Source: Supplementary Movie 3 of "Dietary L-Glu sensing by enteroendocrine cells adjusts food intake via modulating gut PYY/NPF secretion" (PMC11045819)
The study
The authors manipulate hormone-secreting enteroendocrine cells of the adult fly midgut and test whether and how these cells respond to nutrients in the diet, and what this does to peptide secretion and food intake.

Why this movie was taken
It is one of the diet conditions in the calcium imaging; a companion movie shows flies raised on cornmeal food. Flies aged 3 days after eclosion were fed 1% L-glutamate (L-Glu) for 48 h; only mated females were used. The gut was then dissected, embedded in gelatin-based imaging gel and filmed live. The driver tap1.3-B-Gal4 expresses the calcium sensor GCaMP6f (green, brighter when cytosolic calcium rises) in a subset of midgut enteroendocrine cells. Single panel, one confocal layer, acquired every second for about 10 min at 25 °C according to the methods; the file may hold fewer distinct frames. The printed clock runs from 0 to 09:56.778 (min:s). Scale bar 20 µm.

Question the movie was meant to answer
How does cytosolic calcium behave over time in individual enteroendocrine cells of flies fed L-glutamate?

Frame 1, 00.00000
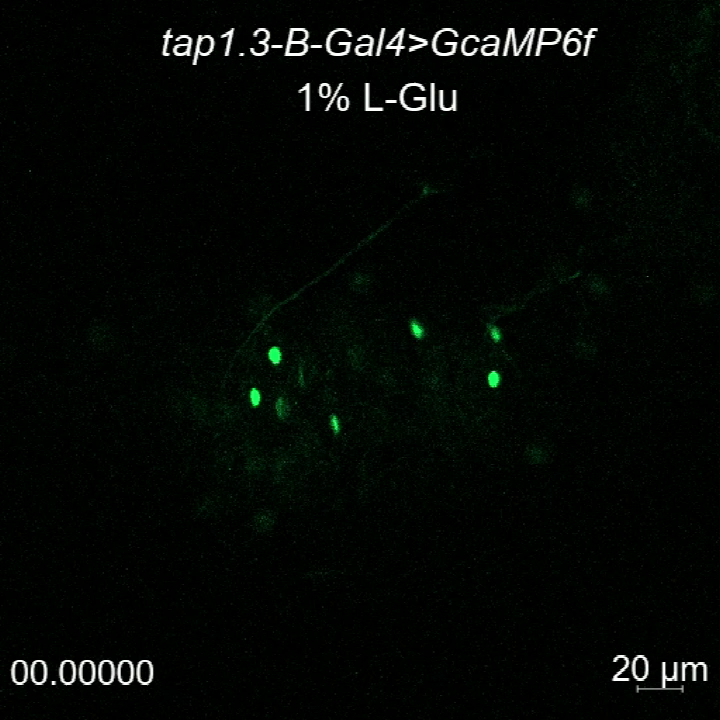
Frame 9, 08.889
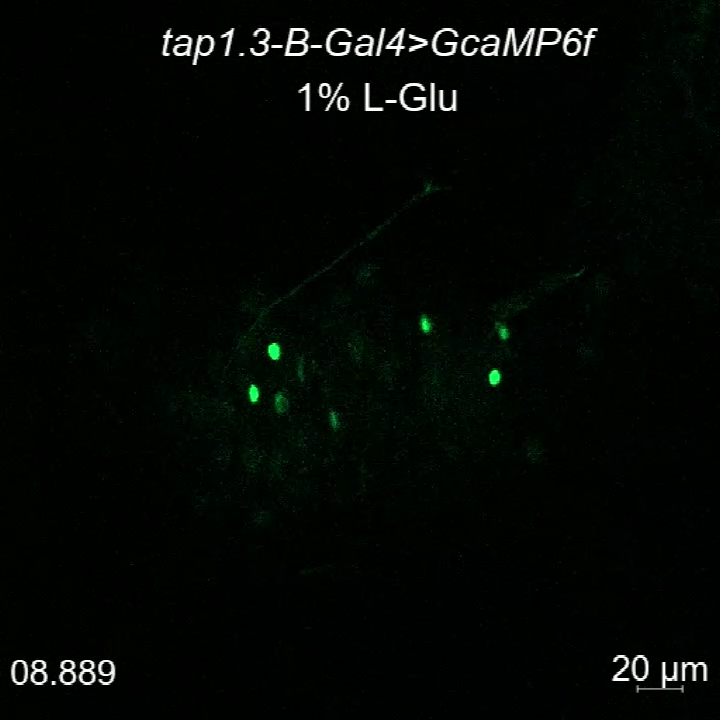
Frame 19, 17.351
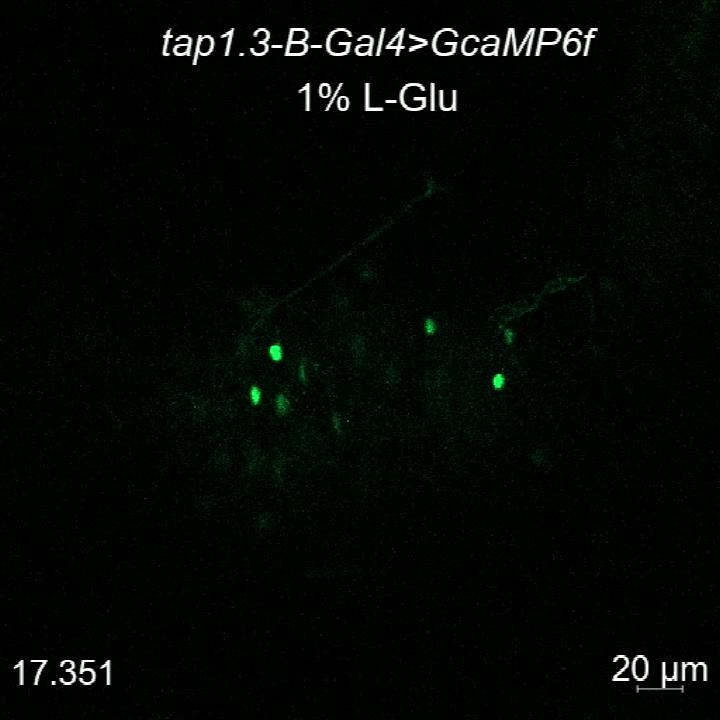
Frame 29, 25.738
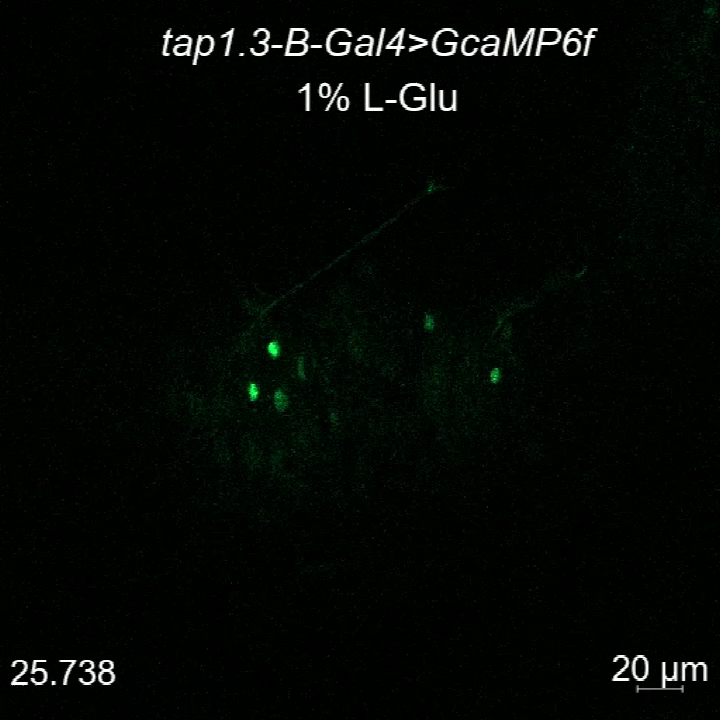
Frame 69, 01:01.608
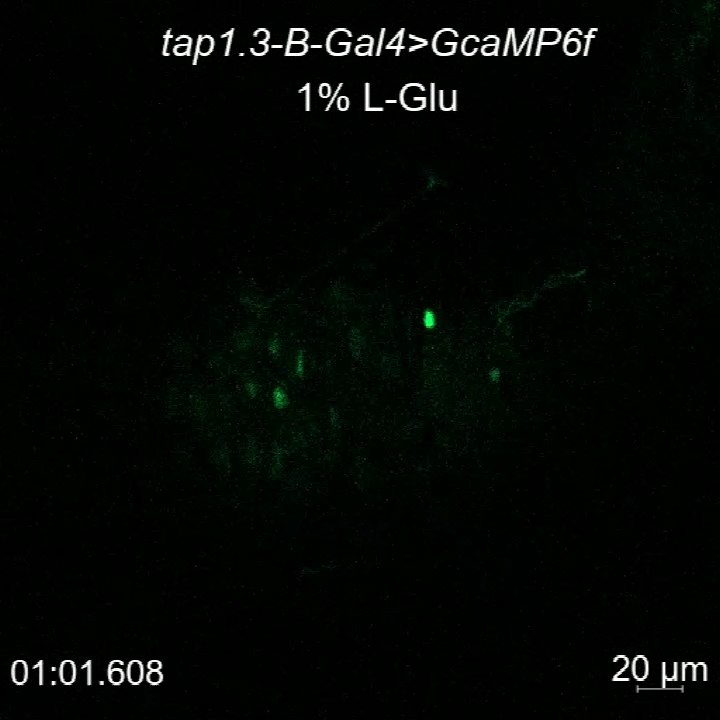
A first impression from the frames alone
Near-field-wide high-calcium state at the start that never recurs and seems stronger and longer than later events. Seen: six sharp cells and several blurred spots are bright together in frame 1, and the six sharp cells dim within about 45 s at their own rates. Later the sharp cells fire mostly singly. The start also differs in kind. The upper left-hand and leftmost cells stay strong for at least 25 s at the start, but the upper left-hand cell's later peak lasts only one or two images and the leftmost cell's less than about 20 s. The upper left-hand cell is also much brighter in frame 1 than at 1:42. Inference: the starting state may be an evoked response to illumination, mounting or dissection, not a chance overlap of spontaneous transients. Known: fly enteroendocrine cells express TRPA1 channels that respond to reactive oxidants, so light-generated oxidants are one candidate. If the start is evoked, the first minute should be left out of diet comparisons, and the evoked response could itself depend on diet.

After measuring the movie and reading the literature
Fly gut hormone cells start recording jointly active
In one glutamate-fed fly gut all six clearly visible firing hormone cells have high calcium together when filming starts and fall within about 45 seconds, then fire mostly one at a time; a cornmeal-fed gut shows a weaker version, and what triggers it is untested.

The cause of this event cannot be tested with these films: there is no dark interval, no laser restart and one gut per condition. What can be tested is whether the joint start is real.

It is. Enteroendocrine cells in fly gut usually oscillate singly, as another ex vivo study reports and as most of this movie shows. At the start, all 6 sharp firing cells are bright, as are 8 of 8 blurred spots I placed by hand, and all fall to baseline within about 45 s. Automatic detection found 14 of 28 sites active in the first three images, at most 5 later, and none of 2000 shuffles matched that. Sites were chosen from the whole film, so start-only sites are counted too. After the first minute coincidences are at chance (p=0.85). A steady cell, the fibre and the tissue haze do not fall with it.

The claim that starting events last longer is clear in 2 of 6 cells. The claim that they are stronger fails as a general statement: the display clips and 2 of 6 cells were brighter later.

The companion cornmeal movie gives partial support. There 8 of 12 sites decline stepwise and image 1 ranks high (p=0.0014), as if filmed later in a similar decay. But most of its sites peak far higher later, its two brightest starting cells are often on anyway, and the start is not unique. The attp control (2 of 14) and stim RNAi (0 of 24) movies oscillate without a joint start; the SERCA and PMCA movies are nearly silent. So the clear case is one gut of six.

The best reading, an inference, is that the locating scan, focusing, gel or handling activated many cells just before time zero. Light is plausible, since blue light excites TrpA1-positive fly taste neurons. Against it, illumination continues as activity fades, and two oscillating guts under the same stated settings lack the start. Mechanical or thermal disturbance fits equally well, and an endogenous event is not excluded.

The source passages, figures and supplement I read do not mention it. By eye, none of ten plotted glutamate cells in Fig. 4a is high at time zero, and the other heatmaps show no shared start, so it may be uncommon or not plotted. Whether the opening peak was counted in the paper's frequencies is unknown.

The lesson is modest: check the first minute of each gut, and restart the laser after darkness, before comparing diets.

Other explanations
Light-evoked oxidants acting on TRPA1 (first reader): about 0.35 for light of any mechanism, TRPA1 untested. For: 470 nm light drives TrpA1-dependent spiking in fly taste neurons; some anterior enteroendocrine cells are thought to respond to HOCl through TRPA1. Against: illumination continues for 10 min while activity falls, so adaptation is needed; movies 4 and 5 lack the start under the same stated laser settings; TRPA1 in these cells was not checked.
Mechanical or thermal disturbance: about 0.35. For: guts are embedded in gel warmed to 37 C, cooled and covered. Against: the delay before recording is not given; movies 4 and 5 were prepared the same way.
Endogenous tissue-wide event (contraction, enterocyte wave, peptide): about 0.2. For: gap-junction block stops oscillation in all gut cell types. Against: no second joint event in 10 min.
Chance overlap: under 0.05 for movie 3 if cells fire independently (0 of 2000).
Focus, gain, bleaching or codec: under 0.05. Steady structures are flat. A small image-1 rank excess in movies 4-7 (0.55-0.68, p=0.05-0.24) vanishes by image 2 and looks like video coding; it may add slightly to the image-1 rank in movies 2 and 3 but cannot make a fall lasting tens of seconds.
L-Glu-specific start: not supported and not testable from one gut per diet; the cornmeal gut starts partly high too.

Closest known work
Nearest, opened: PMC5068967. Same: blue light excites TrpA1-positive fly cells. Differs: taste neurons, spikes, deliberate light; no gut endocrine cells. Left as new: a joint decaying calcium start in midgut enteroendocrine cells, trigger unknown.
PMC9450890, opened (passages): same preparation type; enteroendocrine cells show single-cell oscillations, enterocytes waves, gap-junction block stops all. The passages read do not mention a joint start.
PMC6138423, opened (passages): same cell class; anterior DH31 cells raise calcium after bacterial ingestion, attributed to HOCl and TRPA1; no light.
PMC11045819, opened (source): same movies, reports frequency only.
Search results only, not opened: PMC4699737, PMC11584180, PMC12090271.
Searches were six and matched titles and abstracts, so a start-of-recording remark inside a Methods section would be missed.

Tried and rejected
Frame-1 artefact: rejected, the fall spans several distinct images and 6 of 8 blurred spots fire later. Focus, gain, bleaching: rejected from steady structures. Second joint event: looked for, not beyond chance; a similar shuffle test does find the start. General 'stronger' claim: rejected, clipping and 2 of 6 counterexamples. L-Glu-specific start: not supported. Joint start in movies 4-7: not found. A check ended in a memory error and a check gave no output; both analyses were redone.

